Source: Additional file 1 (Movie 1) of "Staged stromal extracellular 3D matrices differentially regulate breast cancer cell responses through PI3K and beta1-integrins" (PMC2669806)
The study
The authors let fibroblasts lay down three-dimensional (3D) extracellular matrices, remove the fibroblasts, re-culture human breast epithelial cell lines in the matrices, and measure growth, shape and movement. Control ("early") matrix comes from mouse NIH-3T3 fibroblasts; tumor-associated ("late") matrix comes from fibroblasts of mouse squamous cell carcinomas.

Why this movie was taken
It is part of the basic comparison of cell lines across substrates, here MCF-10A, an immortalised, non-tumorigenic line, seeded as individual cells, with no inhibitor mentioned. Montage of three separate fields: 3D control matrix (3D Ctrl, top left), 3D tumor-associated matrix (3D TA, top right), ordinary 2D culture (2D Ctrl, bottom left). Bottom right holds only the cell name and scale bar. Greyscale transmitted light, no fluorescent markers. Six hours; the methods give one image every 10 min, fitting the 37 frames. Scale bar 100 µm; no printed clock.

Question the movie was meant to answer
How do MCF-10A cells look, move and arrange themselves relative to one another on each of the three substrates?

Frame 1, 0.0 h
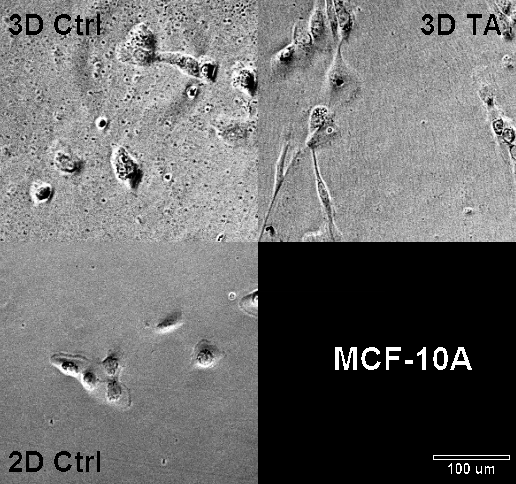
MCF-10A cells are non-tumorigenic mammary epithelial cells. They grip their substrate through integrins, crawl by actin-driven protrusion and actomyosin contraction, and can bind neighbours through E-cadherin junctions. What they stand on should shift the balance between spreading, travelling and clustering. A 2D surface offers a flat sheet of adhesion sites, whereas fibroblast-derived matrix offers a fibrous, fibronectin- and collagen-rich mesh. In other work, tumor-associated matrices often have more parallel fibres, which can steer cells by contact guidance. The movie tests how one cell line responds to all three settings.

The cells already differ at the start. On 2D, they have spread thin lamellae around a thicker nuclear region; four touch in a small group while others sit alone. In control matrix, most are compact and irregular, with few long protrusions, although one elongated cell bridges a bulky cell or clump and a rounded neighbour. In tumor-associated matrix, many are spindle-shaped, with long, tapering processes that join them end to end in chains running roughly along one axis. That shared direction suggests guidance by aligned fibres, but the fibres are not clearly resolved, and cells pulling on one another could also stretch them. Contact alone does not prove mature junctions, and motility cannot be judged yet.

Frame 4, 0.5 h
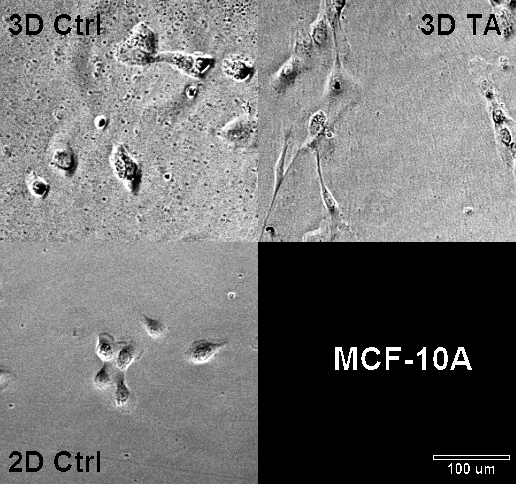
MCF-10A cells are motile on all three substrates, but they use that motility differently. On 2D, the outermost cell of the four-cell group swings inward around its neighbours, about 50 µm in half an hour, while staying close to them, so the straggling group compacts. Actin-driven crawling with retained cell-cell adhesion would explain this, though no junctions are visible. The lone cell nearby moves about 20 µm toward the group, while another mostly reshapes, drawing out a tapered end without travelling far.

In tumor-associated matrix, displacement runs largely along the chains. One spindle cell's body slides away from the neighbour above it, still attached by a thin process, and two side-by-side cells in the far chain separate into tandem as a lamella extends at its tip. This fits guidance by fibres, although tension between cells could contribute.

In control matrix, most cells shift only about 10–20 µm or hold position. The elongated cell and its rounded neighbour draw together into one compact mass; this looks like tighter contact, not fusion.

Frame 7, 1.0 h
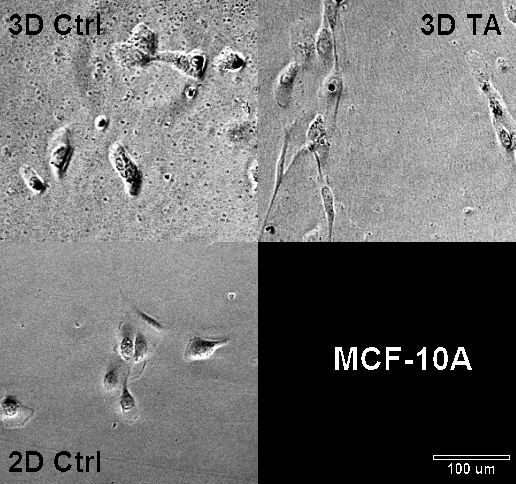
On 2D, the MCF-10A cells stay in contact while each remains free to crawl, so the group rearranges rather than simply compacting. The two upper cells shift about 25 µm in the same direction and press together along a straight border. The lowest cell keeps a broad lamella facing away from the group but stays tethered by a narrow process. Adhesion opposing outward traction probably explains this, although E-cadherin is not visible. The nearby lone cell thins into a spindle, and another crawls into view behind a wide lamella.

In tumor-associated matrix, cells lose side protrusions: one in the main chain retracts its lateral lamella, and the cell beside that chain lengthens parallel to it. The two front cells of the far chain advance roughly 10–12 µm together, and the gap opens between them and the third cell, which stays put. This strengthens the case for axial guidance, although tension remains possible.

In control matrix, the three lower cells become more elongated but barely travel, so a stretched shape alone does not mean fast migration.

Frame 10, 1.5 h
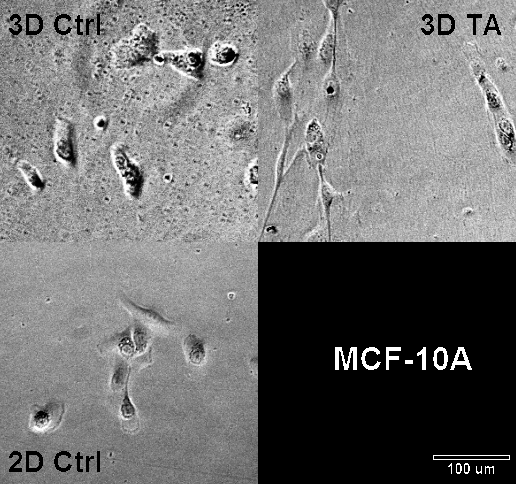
MCF-10A cells on 2D now show crawling as a cycle of protrusion and rear release. The cell that recently entered view moves about 40 µm toward the group behind a broad lamella, stretches out a tapered rear, then pulls it in. The isolated cell opposite withdraws its long process within about 10 minutes and rounds up, probably by actomyosin contraction as adhesions release, yet relocates little. The lone spindle spreads and meets the upper pair, while the lowest cell stays tethered.

In tumor-associated matrix, the cell beside the main chain tapers further, and its lower end reaches the thin cell below, adding an end-to-end contact. The far leading cell advances another 10–15 µm. However, a cell lower in the main chain sends out a sideways protrusion, so guidance biases protrusion rather than forbidding it.

In control matrix, one lower cell retracts its rear and shifts about 15 µm, while its neighbours barely travel. A small round body appears on the bridge too abruptly for crawling; it probably drifted there.

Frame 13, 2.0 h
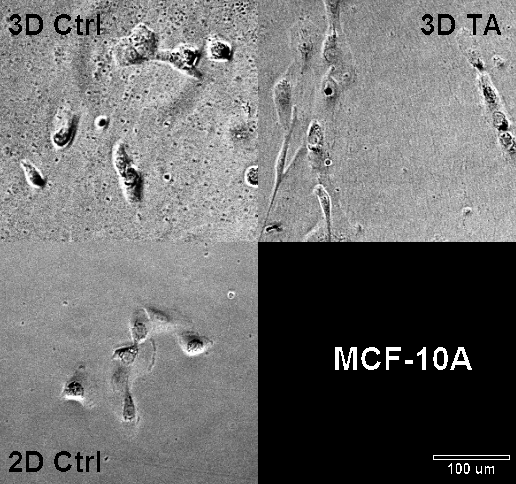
MCF-10A contacts now prove easy to loosen, and the clearest breaks are in tumor-associated matrix. There, two thin links in the main chain let go within about 20 minutes: the process running down to the dark-spotted cell disappears, and the lower cell pulls its upper tip and side protrusion back into a blunt end. Fast recoil suggests tensed tethers released by actomyosin contraction, so tension had probably helped stretch these cells. The far chain behaves differently: its leader keeps a broad front lamella and advances another 15 µm or so along the axis. Behind it, two overlapping cells slide apart into a file; neither rounded up first, so separation of neighbours is likelier than a division.

On 2D, the single cell near the group crawls about 50 µm toward it behind a broad lamella. The upper pair slides apart to a narrow contact, and one partner forms a border with the former spindle, which has withdrawn its long tail. Neighbours are being exchanged rather than lost.

In control matrix, one cell shifts about 20 µm by rear retraction; others barely travel. The small body leaves the bridge within 10 minutes, supporting drift.

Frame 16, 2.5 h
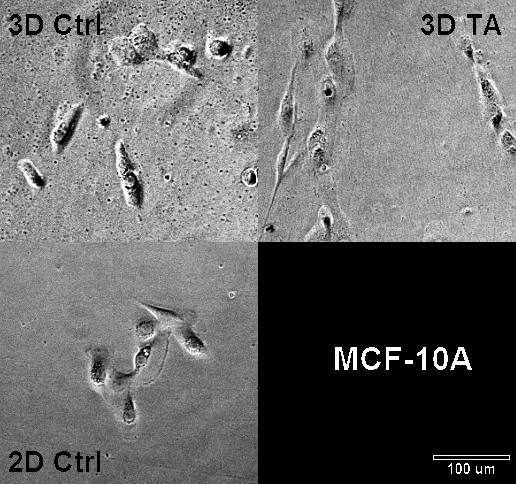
On 2D, MCF-10A cells are building one connected group. The cell that crawled in on one side moves about 40 µm more behind a broad lamella and meets the lower cells within 10 to 20 minutes. On the other side, the long-isolated cell that had rounded up now touches the former spindle, which spread a thin sheet toward it, and elongates as the spindle thins. The middle cell swings and narrows, while the pale cell below forms a sharply concave edge between its neighbours. Such edges usually mark actomyosin tension between anchored points, so the cells are probably pulling on one another.

In tumor-associated matrix, the cell beside the main chain slides about 20 µm along the axis, drawing out a thin process behind it. The far leader moves the opposite way along the far chain, by about 20 µm, and its followers trail by less. Yet an upper main-chain cell spreads a wide sideways lamella and the lower cell retracts further, so alignment remains partial and reversible.

In control matrix, one compact cell stretches into a spindle and the paired-looking cell becomes slimmer, with little net travel: again, elongation without fast migration.

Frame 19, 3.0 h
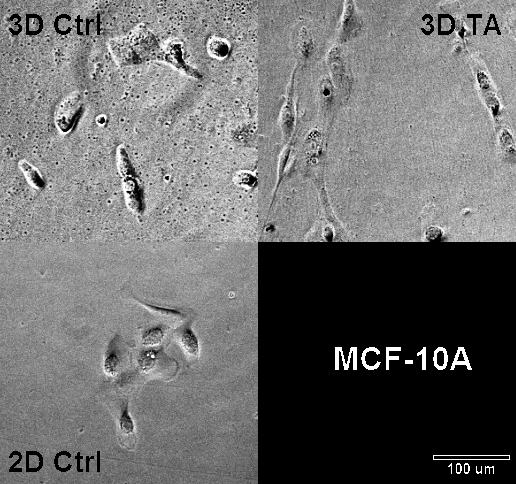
On 2D, the MCF-10A cells turn an open arc into a more compact group by redirecting protrusions inward. The cell that crawled in last first extends a pointed lamella away from the group, then spreads a broad one into the concave gap within about 10 minutes and reaches the middle cell. The concave edge is lost as the gap fills, as expected if tension eased or protrusion outpaced it. The middle cell packs under its neighbour as the lamella on its free side shrinks. The lowest cell still pulls about 15 µm outward while tethered.

In tumor-associated matrix, a thin process again links the granular cell to the lower cell, whose body moves about 20 µm away, so broken contacts can re-form. The far leader advances about 25–30 µm, its fastest stretch so far, and two followers shift 10–15 µm the same way. Another cell enters behind a lamella, heading in roughly the same direction.

In control matrix, the compact cell near the bridge draws in its last fringe and becomes a sphere, which could be adhesion loss or mitotic entry. The bridging cell closes up against the bulky clump, leaving a tail still anchored behind it.

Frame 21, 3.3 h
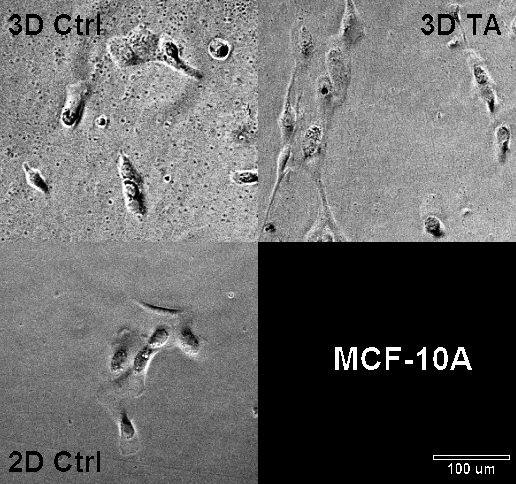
On 2D, the MCF-10A group stays closed on its inner side, where the leftmost cell and the middle cell now lie side by side, but the free side pulls taut. There the middle cell's rounded lamella straightens into a stiff-looking edge within 10 minutes, then becomes a sharply concave border as the cell narrows. Actomyosin pulling the membrane inward between anchored points would explain this rapid change. The leftmost cell moves roughly 10 µm inward behind a new lamella, while the lowest stays faintly tethered.

In tumor-associated matrix, the far leader advances about 23 µm in 20 minutes, its fastest yet, drawing out a thin trailing process to the cell behind. The two followers also move forward by about 10 µm, and a clear gap opens between them and the rear cell of the chain. The incoming cell advances about 10 µm in the same general direction. The cell beside the main chain earlier slid the other way, so guidance seems to bias axis rather than set one direction.

In control matrix, one cell draws its thick body away from a flattened upper end, the lower spindle shortens, and the rounded cell remains a single sphere.

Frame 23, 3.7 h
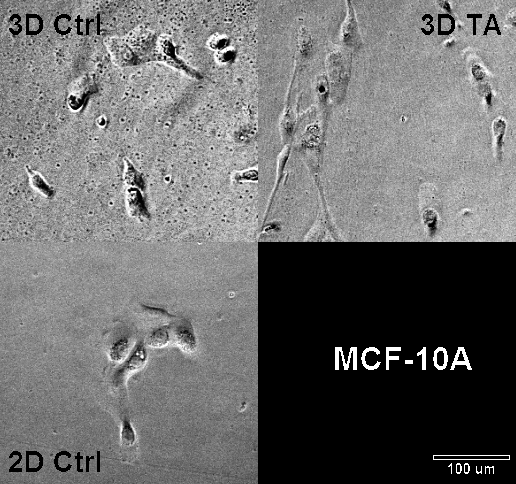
In control matrix, an MCF-10A cell divides. The cell that had become a sphere by 3.0 h was therefore entering mitosis. It is still a single sphere, about 27 µm across, at 3.3 h, becomes two touching spheres within 10 minutes, and by 3.7 h both daughters have less regular outlines, probably as they begin re-attaching. Cytokinesis probably pinched the cell between two frames, although the furrow was not caught. Nearby, a compact cell moves its thick body about 25 µm toward its flattened upper end, completing a crawl that began with that end extended.

On 2D, the pale lower cell's lamella shrinks to a narrow strand as the concave edge lengthens toward the still-tethered lowest cell, fitting continued contractile pulling. The two right-hand upper cells close together.

In tumor-associated matrix, the granular cell flattens and spreads sideways to the neighbouring chain, so lateral contacts form too. The far leader pulls in its thin trailing process and reaches the edge of the field, having covered about 135 µm along the axis since the start. The rear cell follows by about 10 µm, while the incoming cell lengthens along the shared axis.

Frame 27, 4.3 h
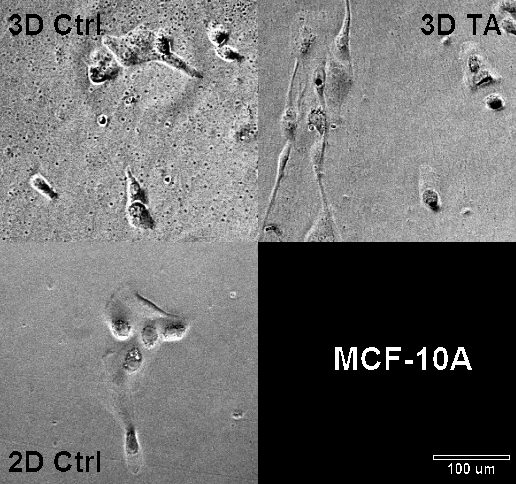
In control matrix, an MCF-10A cell shows real translocation. The compact cell travels about 45 µm, steadily, until it abuts the bulky clump along a straight border; small steps there were therefore not a fixed limit of this matrix. The mitotic daughters move apart as one extends a pointed protrusion outward, consistent with re-adhesion and renewed polarity after division.

In tumor-associated matrix, the rear cell of the far chain closes about 35 µm on the cells ahead while shortening into a sphere. Its trailing tail has been pulled in, so rear release with contraction is likely, though mitotic entry is possible. With the leader gone from view, the two followers spread side by side, while the incoming cell advances about 25 µm behind its lamella. The granular cell compacts and drops its sideways contact as a spindle-shaped bulge appears below; whether that is a separate cell is unclear.

On 2D, the leftmost cell turns a broad lamella toward its free outer side, the right-hand cell swings inward, and side lamellae spread from around the granule-bearing middle cell. The lowest cell creeps outward, still faintly tethered.

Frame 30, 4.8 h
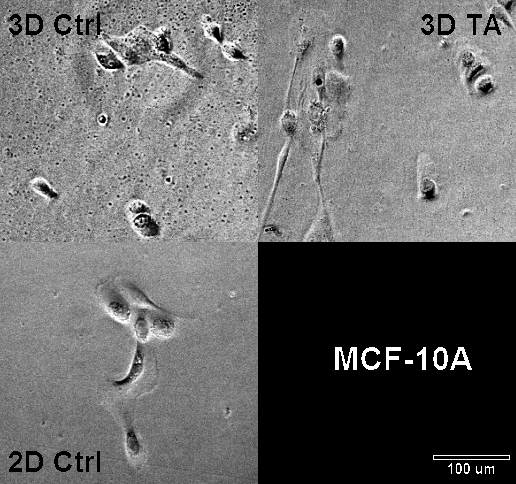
In tumor-associated matrix, MCF-10A cells lose more of the stretched shape that defined the chains. The upper main-chain cell's long process lets go between 4.5 and 4.7 h, and the cell recoils into a compact oval by 4.8 h, consistent with adhesion release under actomyosin tension. The granular cell below grows bubble-like bulges; blebbing or vacuoles could explain them, and death cannot be judged. The rounded rear cell of the far chain closes another 25 µm on the cells ahead, still undivided, so mitosis remains unproven. The incoming cell advances roughly 15 µm.

In control matrix, the upper cell of the lower pair withdraws its pointed end by about 40 µm, more than half of it within 10 minutes, and packs against its partner: retraction here tightens contact. The daughters draw farther apart along a narrow link.

On 2D, the granule-bearing middle cell spreads a broad lamella on its right while its opposite edge bends into a taut crescent. The pale cell below probably forms the dark, thickened end of that crescent. The upper cells pack closer; the lowest cell's outward creep stalls.

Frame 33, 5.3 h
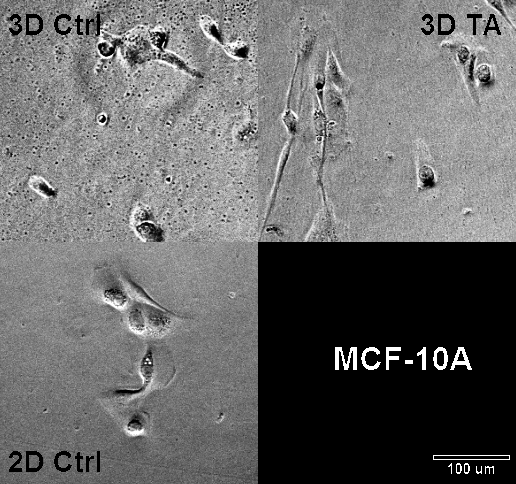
On 2D, the MCF-10A group divides its loyalties as contractile pulling reorganises contacts. The middle cell loses its narrow contact with its upper neighbour by about 5.2 h, leaving a gap of only about 10 µm, while the four upper cells pack together. It stays joined to the pale cell, which is probably the dark bar below it. The lowest cell, long tethered as it crept away, now rounds and reverses about 20 µm toward the pale cell, broadening their contact. Rear adhesion release under tether tension would explain this.

In tumor-associated matrix, the recoiled oval cell starts re-spreading within 10 minutes and becomes pointed along the chain axis, so its collapse was reversible. The granular cell slims, and some of its bulges shrink, favouring transient blebbing over death. In the far chain, the rear cell stays round and undivided but keeps moving up beside a follower that extends a long process; the incoming cell advances about 15 µm.

In control matrix, the cell abutting the bulky clump loses its straight border and rounds into a near-sphere. It keeps a thin sheet beside it, so simple adhesion loss is at least as likely as mitotic entry. The lower pair shifts about 10 µm together.

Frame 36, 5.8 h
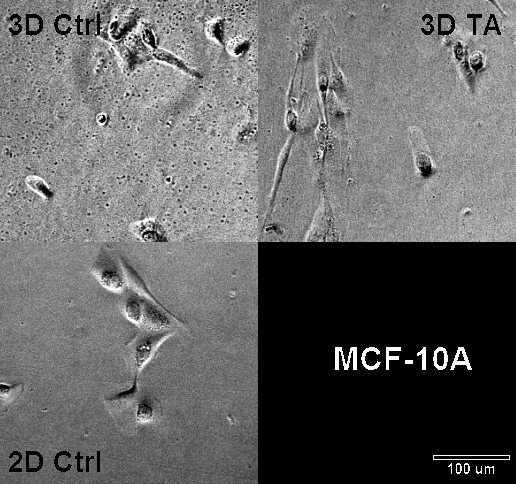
On 2D, the granule-bearing middle MCF-10A cell reconnects with the upper group by turning a broad lamella into a directed point. Its lamella spreads toward the group by 5.5 h, collapses into a sharp corner within 10 minutes, and reaches the group's pointed end by 5.8 h. Actomyosin pulling between adhesion points probably sharpens its concave edge, while its link to the pale cell below thins to a strand. The lowest cell moves another 20 µm inward, while a new cell crawls into view, lamella first.

In control matrix, the rounded cell beside the bulky clump proves motile rather than mitotic: it spreads a thin lamella by 5.5 h and travels about 30 µm along the clump's edge by 5.8 h. Its curved outline remains continuous, with no furrow or separate daughters, although overlap blurs it. The earlier daughters stay joined at a narrow link as their bodies compact.

In tumor-associated matrix, the rounded rear cell of the far chain and its neighbour shift about 20 µm together, and the incoming cell advances about 15 µm along the axis. The granular cell's lower process fades and bright granules persist, so vacuoles remain possible.

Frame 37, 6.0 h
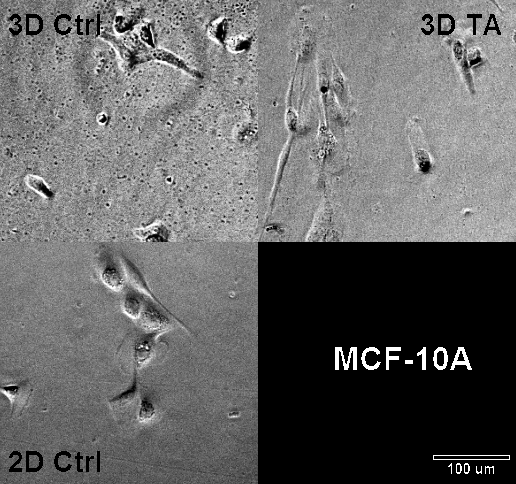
In tumor-associated matrix, the rear MCF-10A cell of the far chain ends its rounded phase without dividing. It becomes angular and flat-sided against its neighbour, which narrows into a spindle along the chain axis. This favours reversible adhesion loss and re-spreading over mitosis, although no adhesions are visible. The incoming cell extends its lamella roughly 10–15 µm while its body lags, so protrusion leads translocation. The granular cell broadens but keeps its granules.

On 2D, the granule-bearing middle cell spreads rounded lamellae on both sides while keeping a narrow contact with the group, and the newcomer spreads a broad lamella. In control matrix, bodies shift only slightly; the cell at the clump's edge remains single.

Over six hours, cells on 2D mostly stay in a shifting, contact-rich group. Those in tumor-associated matrix favour elongated arrangements and travel along one axis, singly or in file. Those in control matrix vary more in shape; several move 50 µm or more in small steps, while one hardly moves. With one field each, these are tendencies rather than measured differences.

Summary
MCF-10A cells crawl by actin-driven protrusion, integrin grip and actomyosin-powered rear release, while contacts hold neighbours loosely enough to be exchanged. On 2D, the scattered cells gather into a connected group by 2.5 h. They then keep rearranging, with probable contractile tension bending edges into concave arcs (3.3, 4.8 h); the middle cell loses its upper contact by about 5.2 h and regains it by 5.8 h.

In tumor-associated matrix, spindle cells form end-to-end chains from the start. Links snap around 2.0 h and 4.5–4.7 h, yet recoiled cells re-spread. The far chain travels in file along its axis: its leader covers about 135 µm before leaving the field after 3.7 h, and its rear cell about 100 µm between 3.3 and 6.0 h.

In control matrix, shapes vary from compact to spindle. One cell rounds and divides between 3.3 and 3.5 h; a second that rounds at 5.3 h crawls on undivided. Small steps add up: one lower cell covers about 140 µm by 4.8 h and the lower pair about 90 µm by 6.0 h, while the lower-left cell barely moves.

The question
The movie answers partly. Appearance and arrangement differ clearly: 2D cells have broad lamellae and form a shifting, contact-rich group (3.3, 4.8, 6.0 h); tumor-associated matrix cells are often slender and arranged along one axis (0.0, 1.5, 6.0 h); control-matrix cells are mixed, as singles, pairs and a clump (0.0, 3.3, 4.8 h). Alignment is not exclusive to tumor-associated matrix, because the lower control cells also point in similar directions at 1.5 h.

Cells move on all three substrates, but speed and directionality cannot be ranked. There is one field per substrate, few cells, and some leave or enter. Fibres and junctions are not resolved, so causes remain inferred.

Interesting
1. In tumor-associated matrix, the incoming cell travels about 85 µm along the axis between 3.3 and 6.0 h without visible neighbour contact. The far chain moves the same way, but the cell beside the main chain slides the other way (1.5–3.0 h). Fibre guidance may set an axis, not a direction, without cell-cell pulling; in other work, aligned substrates orient single carcinoma cells more strongly than cells held in E-cadherin-rich clusters [PMC5394287]. Moderately sure; image fibres alongside tracked, sparse cells, with E-cadherin blocked and with randomised fibres.

2. Also there, the far chain's rear cell pulls in its tail and rounds for over an hour (about 4.2–5.5 h) while still closing on the cells ahead, then flattens undivided; an upper chain cell recoils and recovers within about 30 minutes. Contractility may transiently outcompete adhesion, and the rounded cell may be towed or crawl with little spreading. The shape changes are clear, the mechanism uncertain; image paxillin and myosin, then inhibit ROCK or myosin.

3. In control matrix, the daughters born by 3.5 h separate but appear joined by a narrow link at 4.8 h and still at 5.8 h. This could be a midbody bridge with slow abscission, or merely a retraction fibre or ordinary contact. Low confidence; label tubulin and a midbody marker, and compare abscission times across substrates.

